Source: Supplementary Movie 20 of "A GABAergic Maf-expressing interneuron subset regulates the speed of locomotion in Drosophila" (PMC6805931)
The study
The authors examine neurons of the Drosophila larval nerve cord that express the Maf transcription factor Traffic Jam (TJ), switching subsets of them on in freely moving larvae and observing posture and locomotion.

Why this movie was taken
It is the experimental animal for the most restricted subset, about three midline GABAergic interneurons per segment that express TJ, Period and Gad1. One third-instar (L3) larva is filmed on what is probably the agar/grape-juice plate of the manual assay. Genotype on the opening card: per-gal4, UAS-lexA-DBD; Gad1-AD, lexAop>>dTrpA1, TJ-Flp. Only cells with all three drivers should make dTrpA1, a channel that activates neurons when warmed. The opening card reads 23°C (channel not activated); the assay compares 23°C with 31°C (activated), so a 31°C part probably follows, but this is not confirmed from the frames seen. Greyscale, no fluorescent marker. No clock or scale bar seen; playback speed unknown. A matching control without Gad1-AD is in another movie.

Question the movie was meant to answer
How does the larva move and hold its body at each temperature shown, and does anything differ between them?

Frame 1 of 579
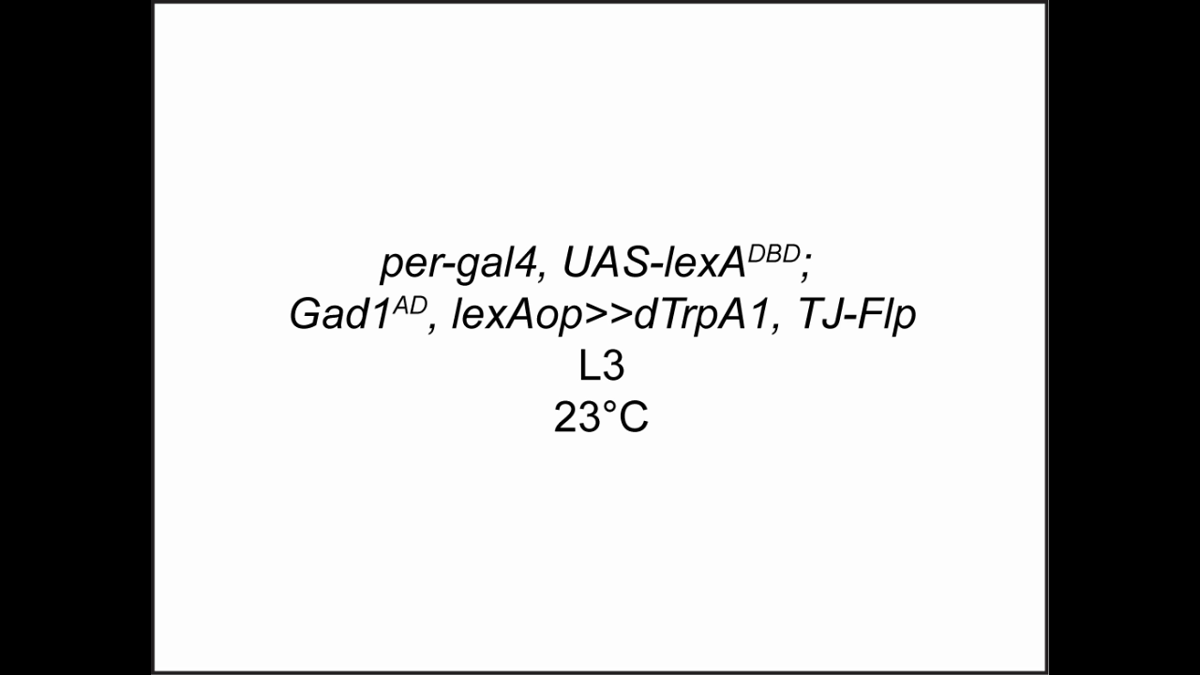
The system is a third-instar larva crawling under the control of its ventral nerve cord. In each segment, motor neurons shorten body-wall muscles, and interneurons set when and for how long they fire. From other work, forward crawling is a wave of contraction passing from tail to head, with each segment shortening and then relaxing against the fluid-filled body, while head sweeps and bends redirect the animal. GABAergic interneurons usually restrain their targets, so they could shape the timing of this wave, muscle tone or posture.

The experiment targets about three midline cells per segment. Period-expressing cells make the LexA DNA-binding half and Gad1-expressing cells make its activating half, so only cells with both assemble a working LexA. TJ-Flp should then remove the block in front of dTrpA1, confining this warmth-gated cation channel to cells that also express TJ. Opening it would depolarise those cells and probably increase GABA release onto their partners, which the movie cannot show directly.

The card gives 23°C, at which dTrpA1 should stay largely closed and the neurons should keep only their native activity. No larva is visible yet, so its behaviour is still unknown; the coming footage should provide this animal's baseline.

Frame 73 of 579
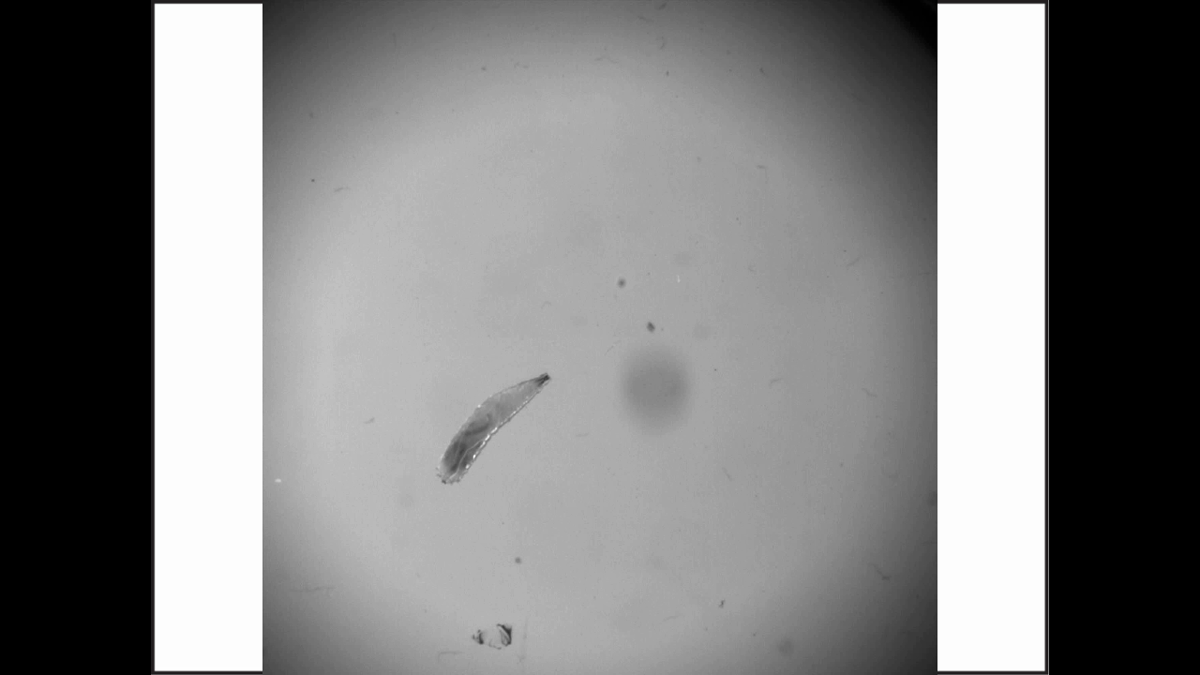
At 23°C the larva holds a long, mostly extended body with a gentle bend, as expected if opposing body-wall muscles are keeping moderate, balanced tone against the pressurised body fluid. The narrow end with the dark tip is probably the head, its mouth hooks and pharyngeal skeleton showing through the cuticle; the blunter end is then the tail, and the darker material in that half is probably gut content. No segment group is obviously bunched, and the body is neither tightly curled nor hunched.

The slight bend could belong to ordinary steering, with longitudinal muscles shortened more on one side, or to a passing phase of a stride. With dTrpA1 expected to be largely closed, this posture probably reflects the circuit's native activity. The first note called the larva crawling, but this first view of it gives a posture only: neither a contraction wave nor displacement can be judged yet.

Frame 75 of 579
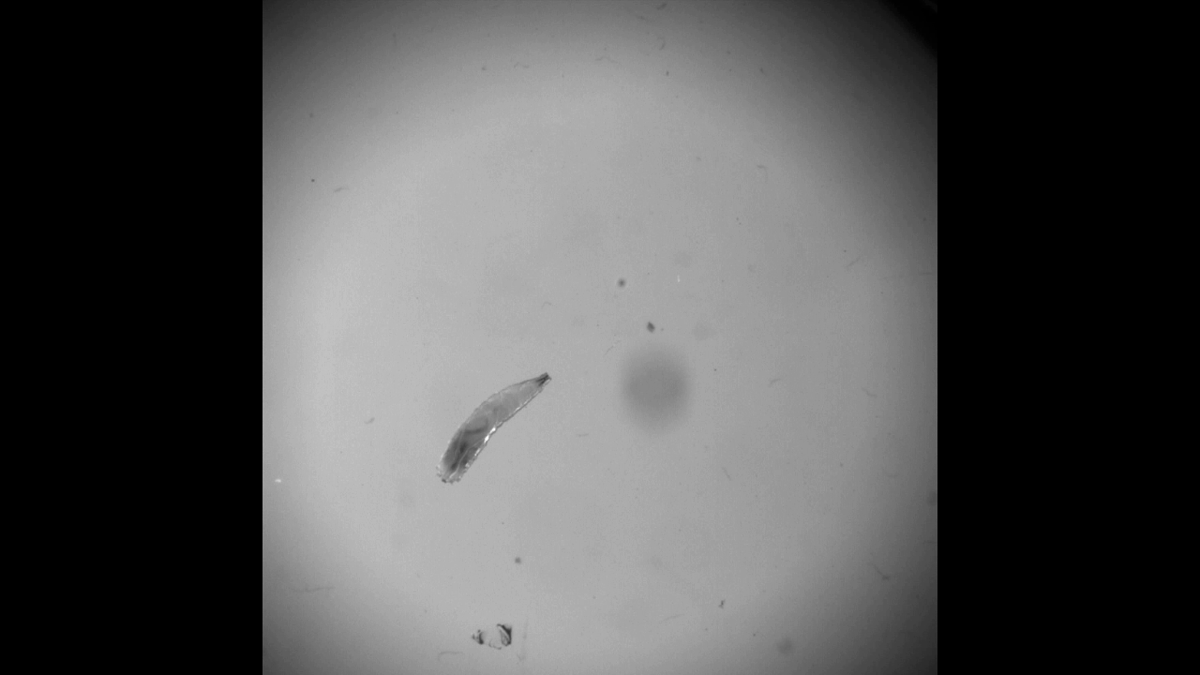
The larva keeps nearly the same posture across these three frames, with head tip and tail in place and the same gentle bend between them. No segment group clearly shortens and no contraction travels along the body, so neither a stride nor a head sweep can be identified yet. The dark gut contents and the body edge in the rear half differ very slightly, which could be the start of internal movement or muscle shortening, but the change is too small to count as an event.

Such brief stillness doesn't mean the larva is paralysed or pausing: with playback speed unknown, two frame steps may cover only a fraction of a contraction cycle. The body remains extended and uncurled, consistent with native motor tone at 23°C, but whether this animal's baseline includes normal crawling still has to be seen.

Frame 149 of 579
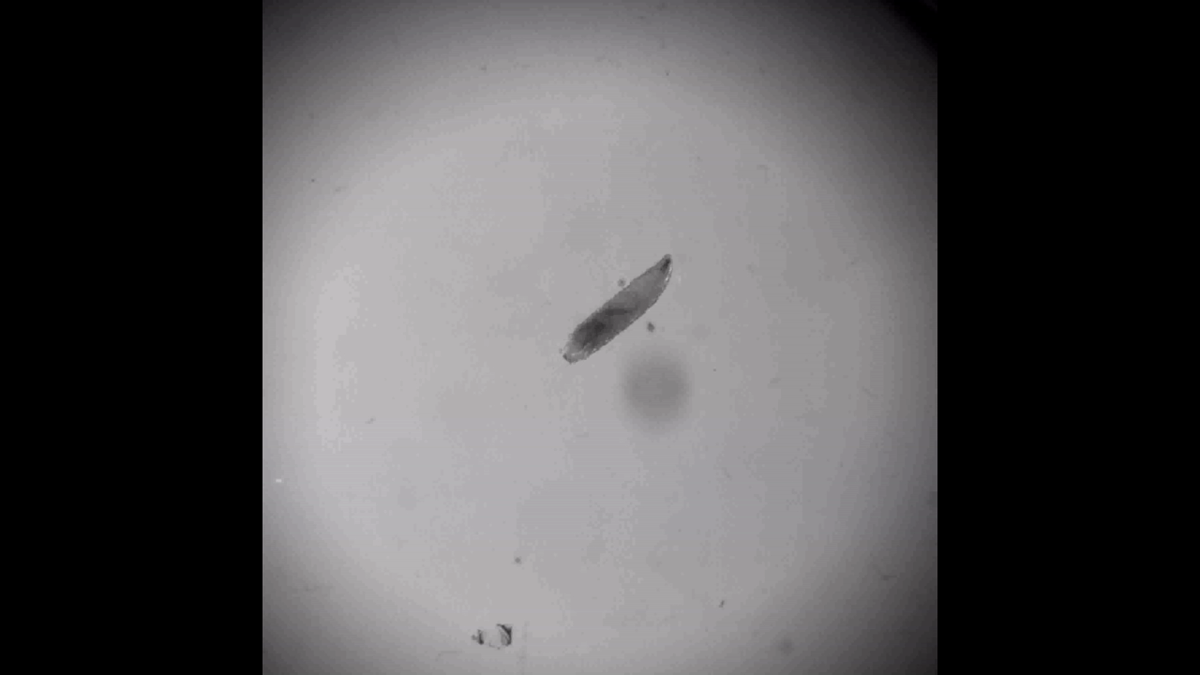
At 23°C the larva is crawling forward: it advances slightly more than one body length with the dark, narrow tip leading, which confirms that end as the head. The tail does not glide but advances in six separate steps of about a fifth of a body length, one every 12-16 frames, and the head surges forward at nearly the same times. These are single strides, each probably one tail-to-head contraction wave. Joint movement of head and tail fits the piston phase known from third-instar crawling, in which a wave reaching the head is coupled to the next forward movement of the tail [PMC9199175].

The initial bend straightens early. Midway, the front segments bend to one side by about 30° while the rear keeps stepping, then straighten within a few frames; by the end the head tips slightly the other way. This brief head sweep probably reflects stronger longitudinal muscle contraction on one side of the front segments, used to sample the surface or steer, and the larva then continues on much the same course.

With dTrpA1 expected to stay largely closed, the motor circuit can therefore propel, bend and recover an extended posture, giving the baseline that the earlier notes lacked.

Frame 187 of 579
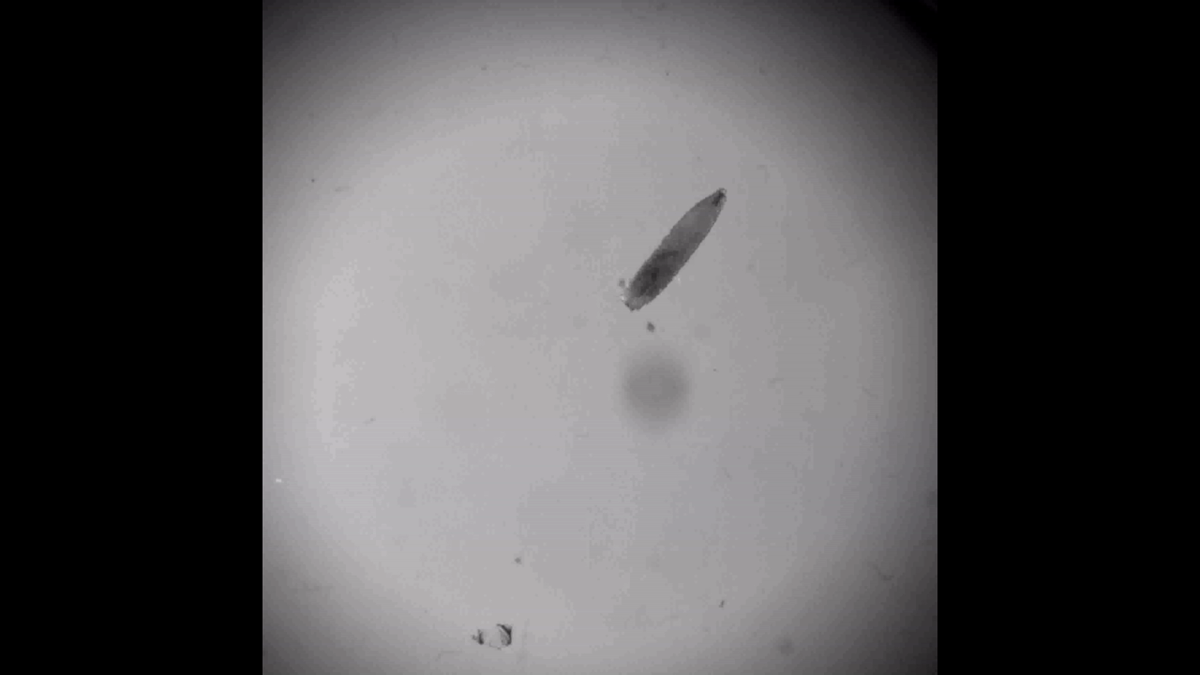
The larva keeps crawling forward at 23°C, and the head bend from the last note turns into a shallow steering turn. The front segments first bend a little further to that side, then the body straightens behind the head on a heading rotated by about 5°. The longitudinal muscles on the inner side of the bend are probably shortening more, then returning to balanced tone as the rear segments follow.

The larva advances just over half a body length, close to the earlier pace. Its strides continue at the same interval of 12-14 frames while it steers, and a further one is under way at the end. Within a stride the head reaches forward and the body lengthens slightly, then the tail catches up and the body shortens, before both ends almost stop. That near-stop probably spans the travel of the next contraction wave through the middle segments, although the wave itself cannot be followed from segment to segment.

The native circuit therefore turns without interrupting its stride rhythm, and no sustained curling or hunching appears.

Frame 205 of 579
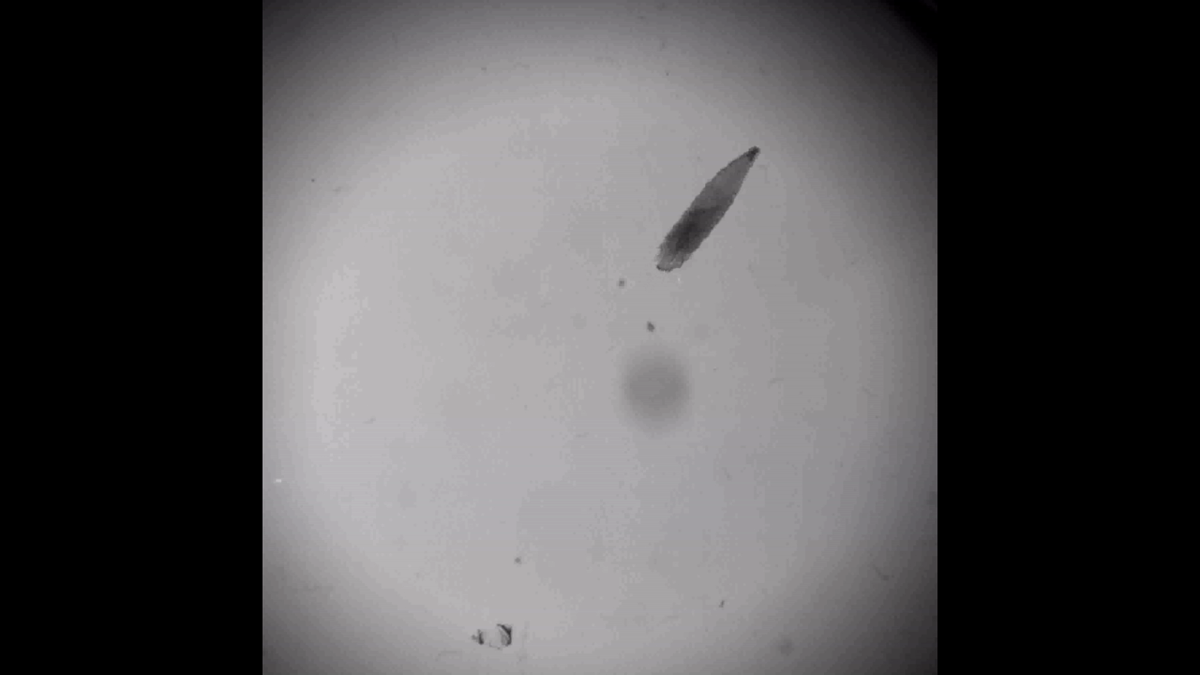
The larva keeps striding forward at 23°C with an unchanged rhythm. The head surges first and lengthens the body; the tail then steps forward while the head nearly stalls, so the body shortens slightly. Both ends almost stop for several frames before the head and tail advance together again in the next stride. The head leads the tail by only a frame or so in most strides, which fits the coupled head-and-tail piston phase described in third-instar crawling [PMC9199175]; the near-stop that follows is probably when the contraction wave travels through the segments between the two anchored ends. The wave itself is still not resolved.

The larva gains about a third of a body length along a nearly straight heading, so left and right longitudinal muscles are probably balanced after the turn. The average pace per frame is slightly higher than before only because this short interval opens and closes on an advance, and so holds nearly two steps. The posture remains extended and its length stays near the starting value.

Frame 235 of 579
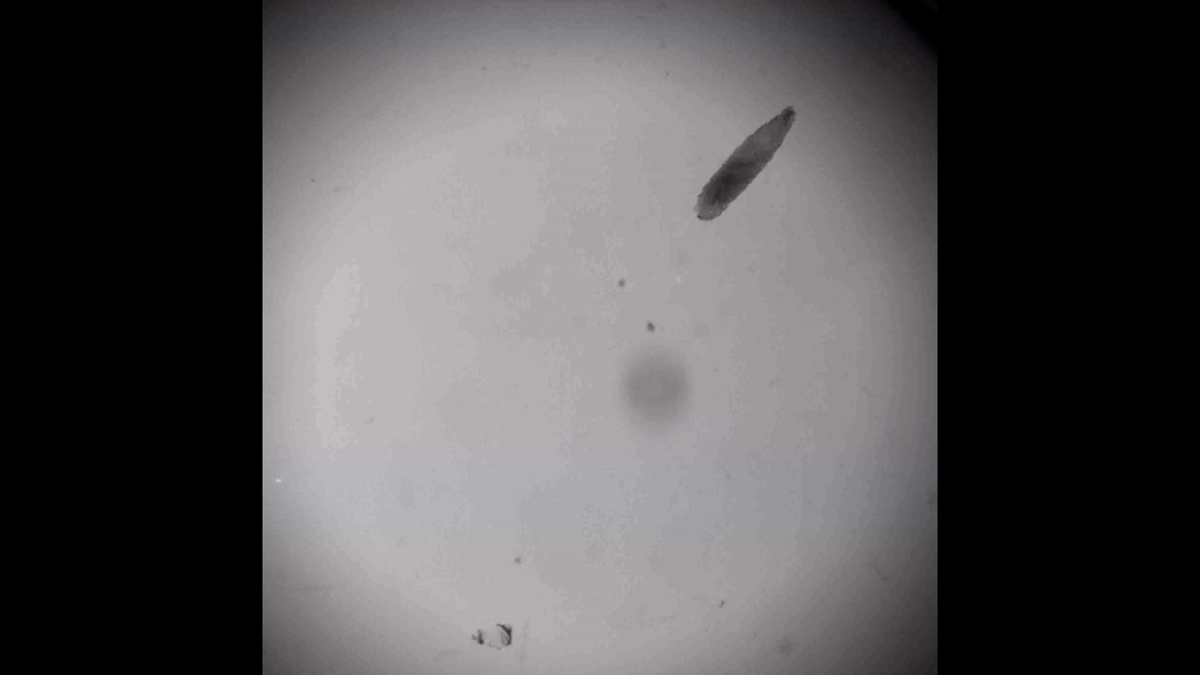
The larva keeps striding forward at 23°C and makes two more full strides. The tail first finishes its last step behind a stalled head, slightly shortening the body, and both ends nearly stop. Head and tail then advance together and nearly stop again. In the second stride the head clearly leads, stretching the body, before the tail catches up. The larva therefore ends a little shorter and fuller toward the front, probably because its nearly fixed volume of body fluid is displaced as longitudinal muscles shorten. Successive steps stay about 14 frames apart and about a fifth of a body length long, as expected if one contraction wave follows another at a steady interval; the wave cannot be followed between segments.

The larva gains roughly two-fifths of a body length with almost no change in heading or head sweep, so left and right muscle drive is probably well balanced. Its pace per frame falls back to the earlier average, which supports stride phase, rather than real acceleration, as the reason for the last interval's faster pace.

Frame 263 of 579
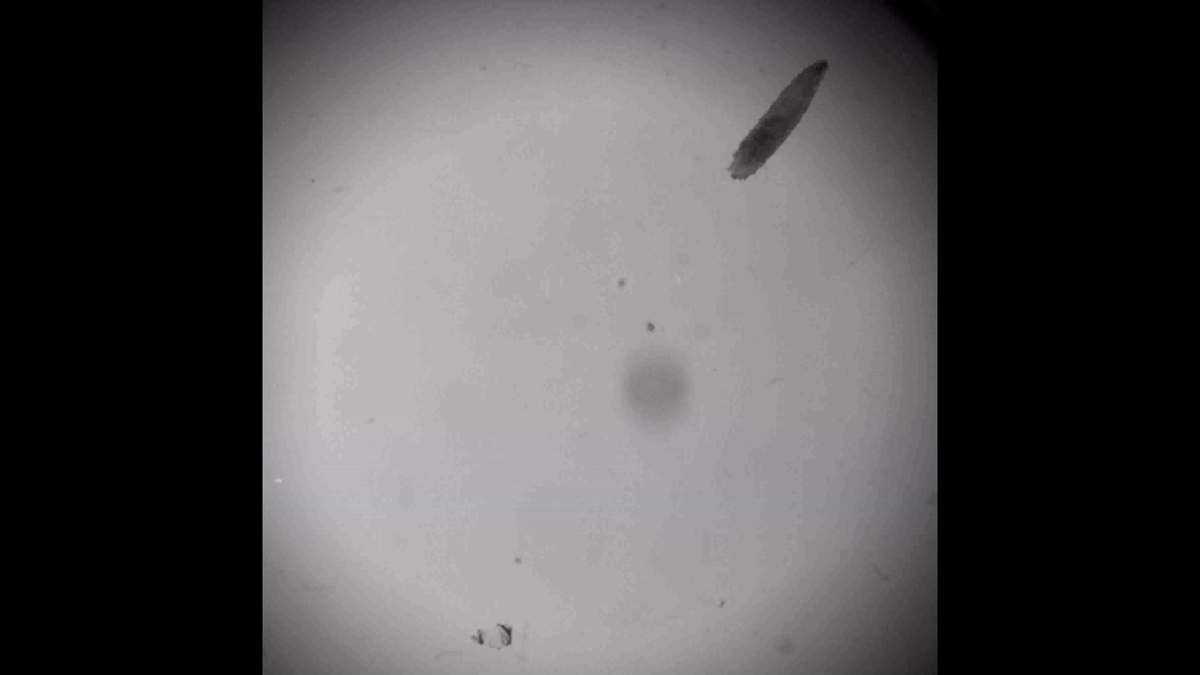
At 23°C the larva keeps striding and adds a small steering bend without stopping to search. The head first makes a small reach and the tail settles; both ends then make a large advance during which the narrow front tip tilts to one side by about 15°. The head nearly halts while the tail creeps forward. Finally the front straightens and both ends advance again, returning the larva to an extended posture.

The bend is confined to the front segments, so their longitudinal muscles probably contract briefly more strongly on one side while the rest of the body continues propulsion. It is about half the size of the first head sweep, and body heading rotates only by a couple of degrees, so it reads as a minor course adjustment.

The larva gains just over a third of a body length in two strides, the second cut off at the end of the clip, so its slightly lower pace need not be real slowing. Across the whole 23°C footage it makes 14 strides at a nearly constant interval of about 14 frames, and the tail never stays still for more than a few frames. This is the baseline: metronome-like forward crawling and prompt recovery from bends, with no sustained curling.

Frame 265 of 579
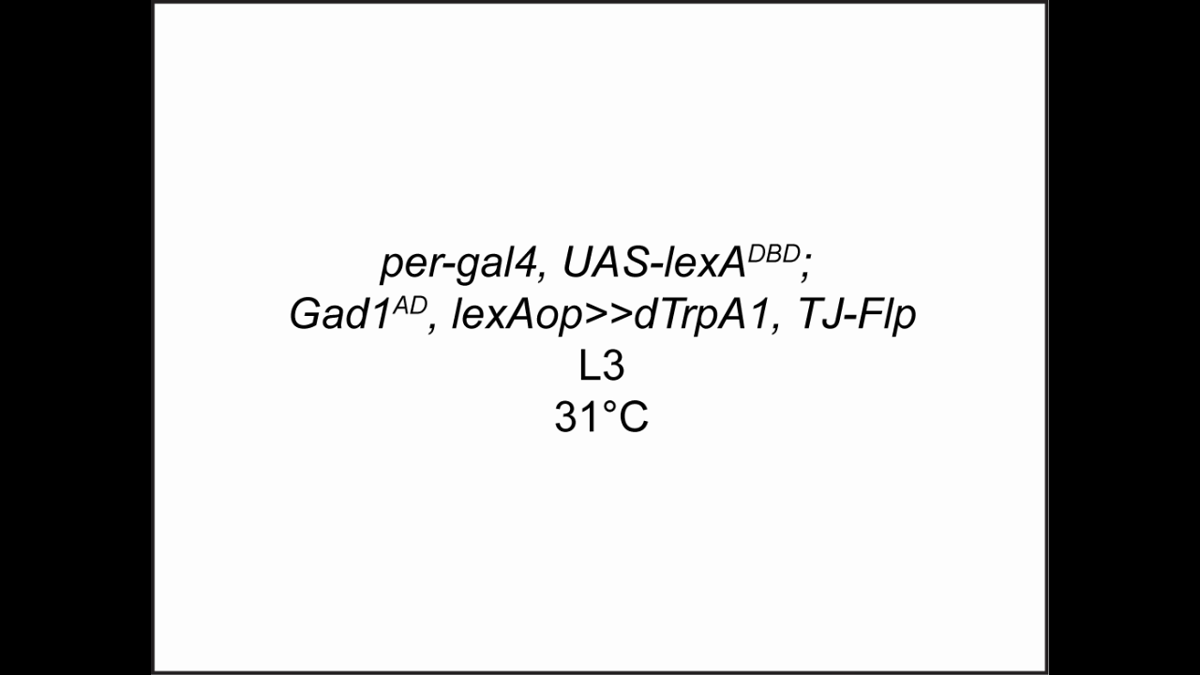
The experiment now moves to 31°C, with the card giving the same genotype and stage, so the three or so midline GABAergic interneurons per segment should be driven by dTrpA1. From other work, this channel opens above roughly 25-27°C and lets cations in, so these cells should depolarise and probably release more GABA along the nerve cord. No larva is visible, so the movie does not yet show any effect, and the card does not say whether the same animal returns.

If their targets are motor neurons or excitatory premotor cells, the extra inhibition could slow or weaken strides and lower muscle tone. If they mainly inhibit other inhibitory cells, contraction could instead increase or posture become distorted. Warmth alone also acts on crawling, and its usual direction is known: in wild-type second-instar larvae kept at fixed temperatures, crawling speeds up and turning becomes rarer up to 30°C [PMC10641456]. A third-instar larva with no effect from these neurons would therefore be expected to crawl faster and straighter than at 23°C. Slowing or more turning would point away from plain warming, although the control without Gad1-AD is still needed to assign it to these neurons.

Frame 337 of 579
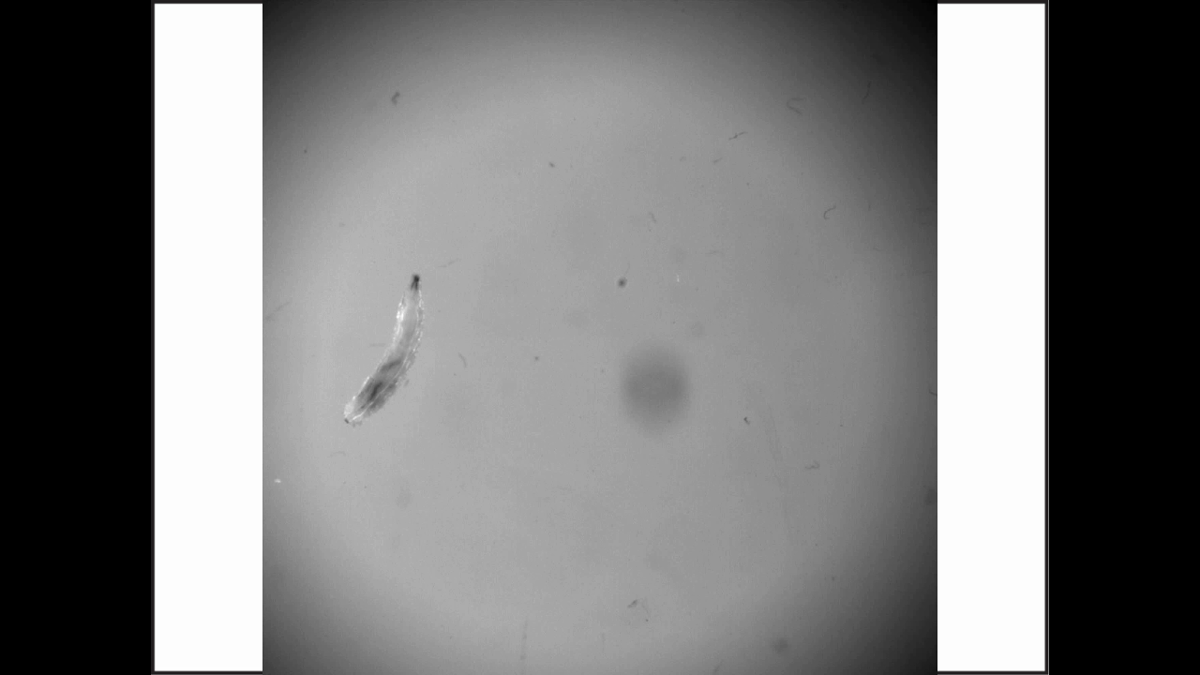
With the midline GABAergic neurons now expected to be driven at 31°C, the larva still holds a long, extended body with one smooth bend, much like its first posture at 23°C. The narrow front with its dark mouthparts reaches forward, and the gut contents again darken the rear half. No segment group is bunched, so the extra GABA release that dTrpA1 should cause has not, at this moment, locked the body wall into a hunch, a tight curl or a general shortening.

The bend runs through the middle of the body, which suggests slightly more longitudinal muscle shortening on its inner side. That could be ordinary steering, a stride phase or an early change in left-right balance.

This is the first view after the card, so it gives posture only. A larva with weakened motor drive could also lie extended, and whether this one still strides, and at what pace, needs the next frames.

